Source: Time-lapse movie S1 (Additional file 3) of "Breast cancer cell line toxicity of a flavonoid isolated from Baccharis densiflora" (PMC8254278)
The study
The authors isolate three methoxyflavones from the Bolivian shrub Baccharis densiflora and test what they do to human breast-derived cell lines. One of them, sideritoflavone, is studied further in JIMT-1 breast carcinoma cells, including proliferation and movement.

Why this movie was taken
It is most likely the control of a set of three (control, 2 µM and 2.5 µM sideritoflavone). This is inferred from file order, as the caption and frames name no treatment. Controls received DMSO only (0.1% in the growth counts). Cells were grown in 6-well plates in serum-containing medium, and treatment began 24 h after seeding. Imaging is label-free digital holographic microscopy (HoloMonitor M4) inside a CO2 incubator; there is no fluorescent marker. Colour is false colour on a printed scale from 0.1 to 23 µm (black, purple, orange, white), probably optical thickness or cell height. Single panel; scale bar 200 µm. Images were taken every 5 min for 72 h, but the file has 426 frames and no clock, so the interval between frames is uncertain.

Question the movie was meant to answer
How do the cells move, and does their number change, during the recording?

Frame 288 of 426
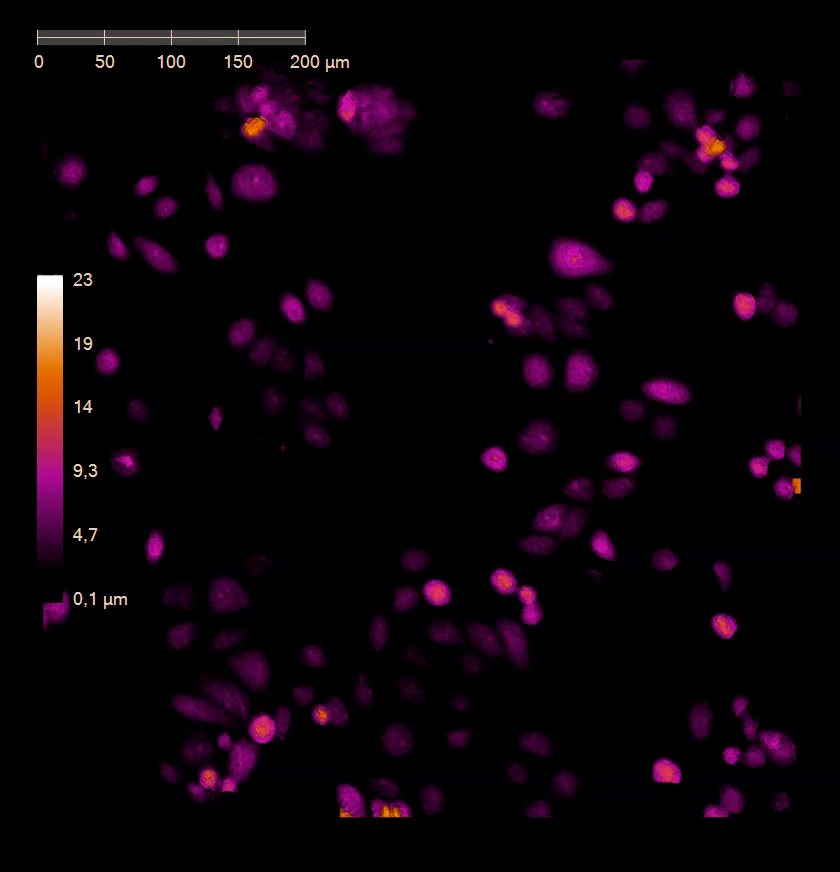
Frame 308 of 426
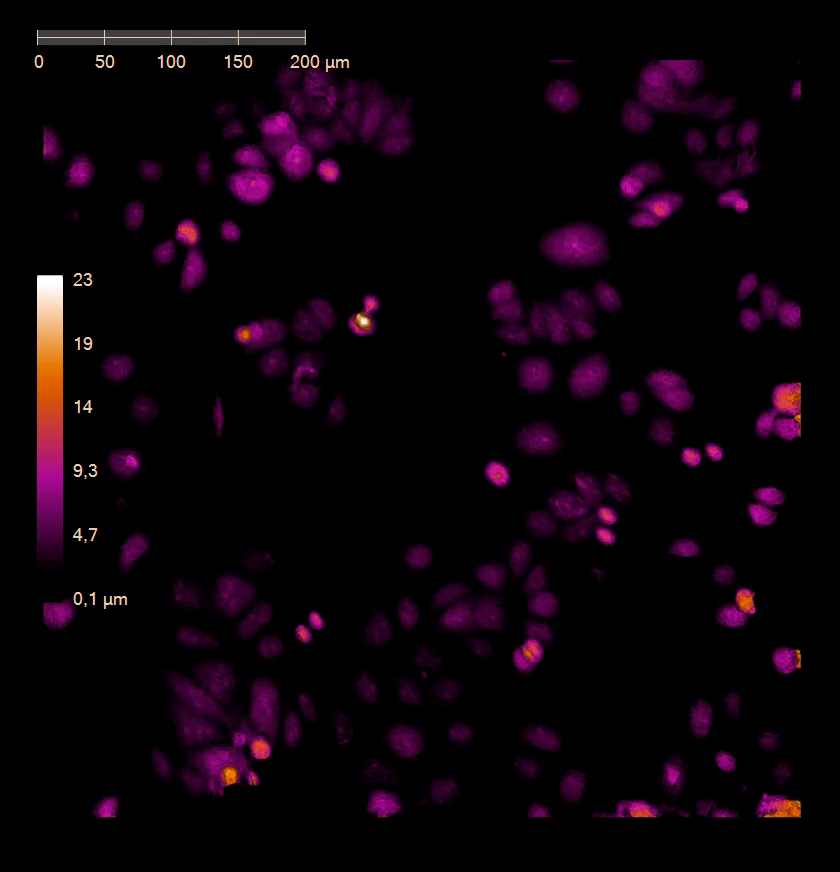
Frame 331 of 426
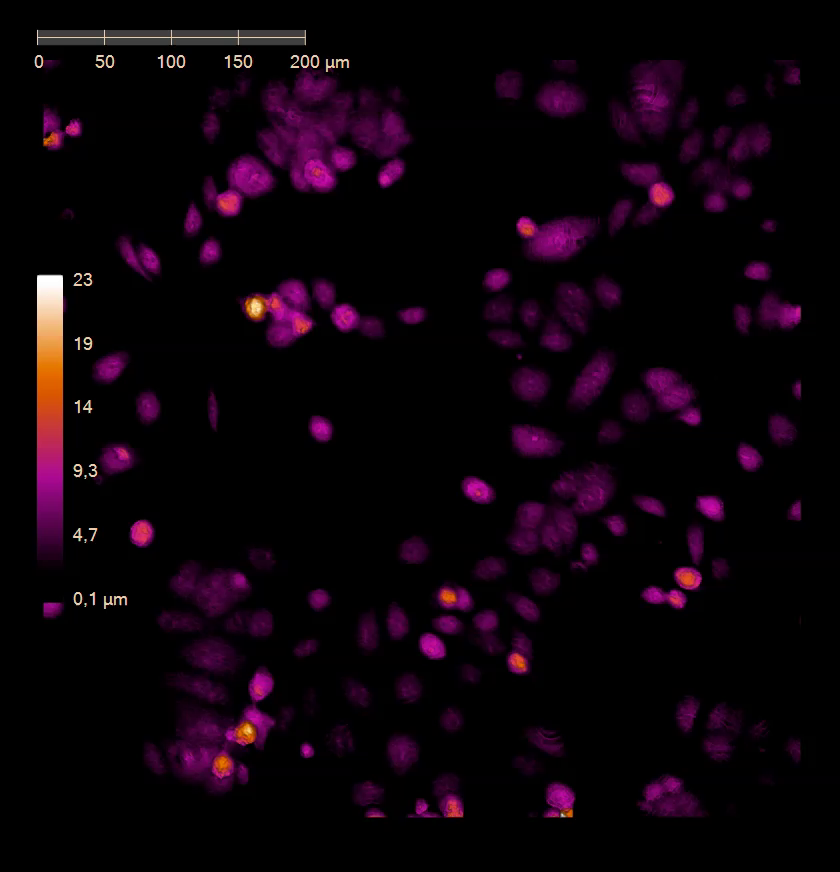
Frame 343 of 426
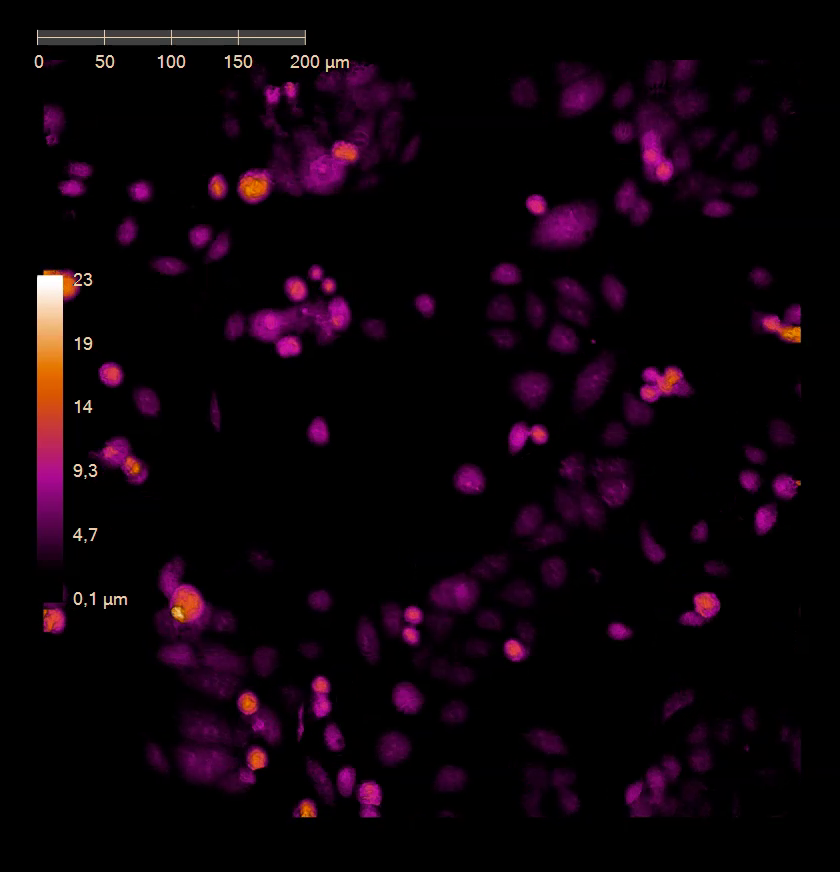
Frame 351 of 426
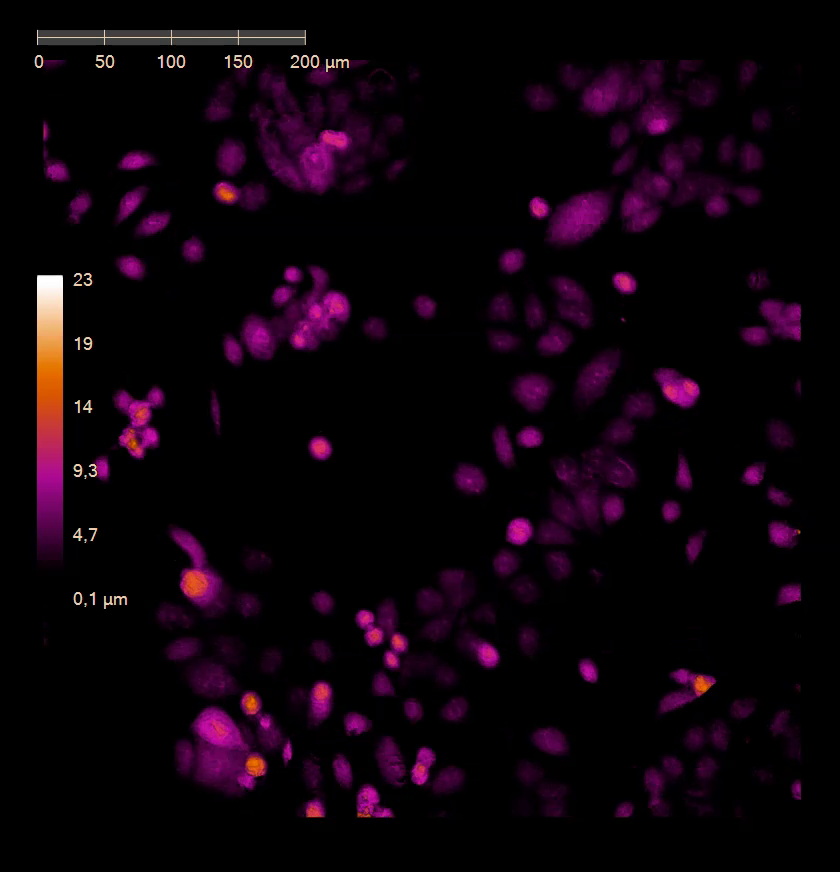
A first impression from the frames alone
A giant cell appears to fail division after a three-lobed stage, then re-enters mitosis and gives two large daughters. Seen: the cell rounds about three frames after its sister. It shows about three lobes at 278 and is one smooth body by 281. It stays single for about 100 frames, rounds to a very thick sphere at 388-392, and is two separate large bodies by 402. Its sister divides normally at 276. Known: failed cytokinesis doubles DNA and centrosomes and often triggers p53-dependent arrest. Inference: this cell escaped such a block, giving a direct sister comparison inside a probable control. Because lobes also appear in the later, successful division, the lobes alone do not prove multipolarity.

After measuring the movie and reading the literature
Giant cancer cell aborts division, later divides
In the untreated control, one of two giant sister breast-cancer cells rounds up, starts to pinch into what look like three lobes, collapses back into one cell without losing half its volume, and 107 frames later enters division again and ends as two giant cells, while its sister splits normally and neither of that sister's two daughters divides again before the movie ends.

Three tests this claim needs could not be run: the number of nuclei, the DNA content and the spindle poles, because the movie has no marker. What follows is one event in one lineage, the only clear failure among its four mitoses.

The lineage sits right of centre in the control movie of JIMT-1 cells. Its ancestor divides at frames 95-97 into two giant sisters, A above and B below. Both grow to about 6,000 um3 apparent volume, near the 99th percentile of objects, and round up three frames apart.

B is the control. It furrows once at 275, and its two daughters stay apart. A stays round as long as B did, then at 278 shows three lobes by eye; automatic splitting finds only two. The next two frames have a phase error. At 281 there is one smooth body. Its volume is 6,140-7,078 just after, against 5,959-6,537 before, and no daughter-sized body leaves. The reader's refuting outcomes, a halving of volume or a departing daughter, are not found.

A remains one cell, grows to about 9,300 and rounds at 388 as one sphere. It again becomes lobed and ends as two large bodies by 399. Volume is less tidy here: it rises to about 11,000 on rounding and falls to about 8,800 in the daughters. It is thus reliable to about 20%, and a small lost fragment cannot be excluded.

A re-entered mitosis after 107 frames. Neither of B's two daughters had divided about 150 frames after birth. That is one cell against two.

The ancestor's division also had a small third lobe that vanished within a frame. Extra lobes thus appear in three of four mitoses, but the small one may be a bleb. Failed cytokinesis is well supported; a multipolar spindle is inferred, about even odds. Escape from a p53 block is untested.

It is not the rule for big cells here: four other large cells gave two bodies, one was ambiguous and three could not be judged. In the two drug movies I saw look-alike collapses but traced the full sequence in none.

The source text I read, Figs 3 and 5 and Supplement 1 do not report it. The nearest paper opened, PMC13325660, already describes spontaneous tripolar mitosis with cytokinesis failure and polyploid progeny; PMC6721694 shows such polyploid cells dividing later. What is left is a clean example with a sister as control: a new case of a known kind.

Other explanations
1. Failed two-way division with strong blebbing, no multipolar spindle: about 0.33. For: transient lobes, no DNA marker, watershed splits 278 in two, normal duration. Against: the lobes at 278 look large with deep clefts, and lobing recurs at 395-398.

2. Daughters persist, overlapped, and only look like one cell: about 0.06. For: daughters in this movie often stay clumped; volume alone cannot exclude it. Against: single smooth outline (solidity 0.97-0.98 just after) and a single sphere at 388.

3. Mitotic slippage without furrowing: about 0.03. Against: deep lobes at 278.

4. Identity swap or an unseen departing daughter: about 0.02. Against: consecutive frames, no halving, no new daughter-sized neighbour.

5. Artefact for the whole event: about 0.01. The bad pixels at 279-280 are artefact, but 278 and 281 are clean.

Separate question: a small third daughter lost at the second mitosis, about 0.2. For: round volume 10,800-11,400 against about 8,800 in two daughters. Against: the flat volume before (9,302) fits the daughters, and the right-hand lobe at 398 appears to join the upper body at 399.

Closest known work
Nearest: PMC13325660 (opened, passages). Spontaneous multipolar mitosis in MCF10A at about 1-2%, mostly tripolar; polyploid viable progeny attributed to cytokinesis failure during or after it, with live imaging. Same: untreated culture, apparent three-way division ending in one cell. Differs: another line, DNA measured. Left as new: only this example in JIMT-1, with a giant sister as control, volume followed, and the next division seen.

PMC6721694 (opened, passages): polyploid MGC-803 and MCF-7 cells, including spontaneous slippage cells in controls, later divide in two or more. Differs: mainly heat stress.

PMC3208627 (opened, passages): 86-91% of drug-made binucleate HCT116, H1299 and HeLa cells enter mitosis irrespective of p53. Same: failure need not stop re-entry. Differs: induced, H2B-labelled.

PMC9957731 (opened, passages): giant ovarian cancer cells whose daughter nuclei fuse and later divide. Differs: mainly organoids, fluorescent.

Not opened, abstracts only: PMC4891019 (cytokinesis regression after chrysotile); PMC4773363 (one-to-four division).

Searches on holography and phase imaging showed no volume-tracked sister pair in the titles and openings returned.

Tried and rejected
Other large round bodies in the main movie (9 rows including the ancestor): besides the ancestor, 4 gave two bodies by eye (ending 64, 345, 358, 379; the first at the image edge). One lobed at 344 and looked single by 345-348, in a pile of cells, and is ambiguous. Three could not be judged (edge or piled cells; two may be the same body as the ambiguous one). So large size does not usually bring failure here, and no failure rate is given.

First tracking run had a wrong seed for A and printed nothing; redone in a check. Fixed-box volumes at 385-402 (10,759, 14,794 and 13,186 at the 2.6 um threshold) took in neighbours and were dropped. In a check both seeds for A's daughters fell on one body; the per-frame list there was used. The small-mitosis detector gave broken tracks (860, median 3 frames), so no normal-cell mitotic duration is claimed. The first scan of the drug movies used the wrong colour range and was redone.

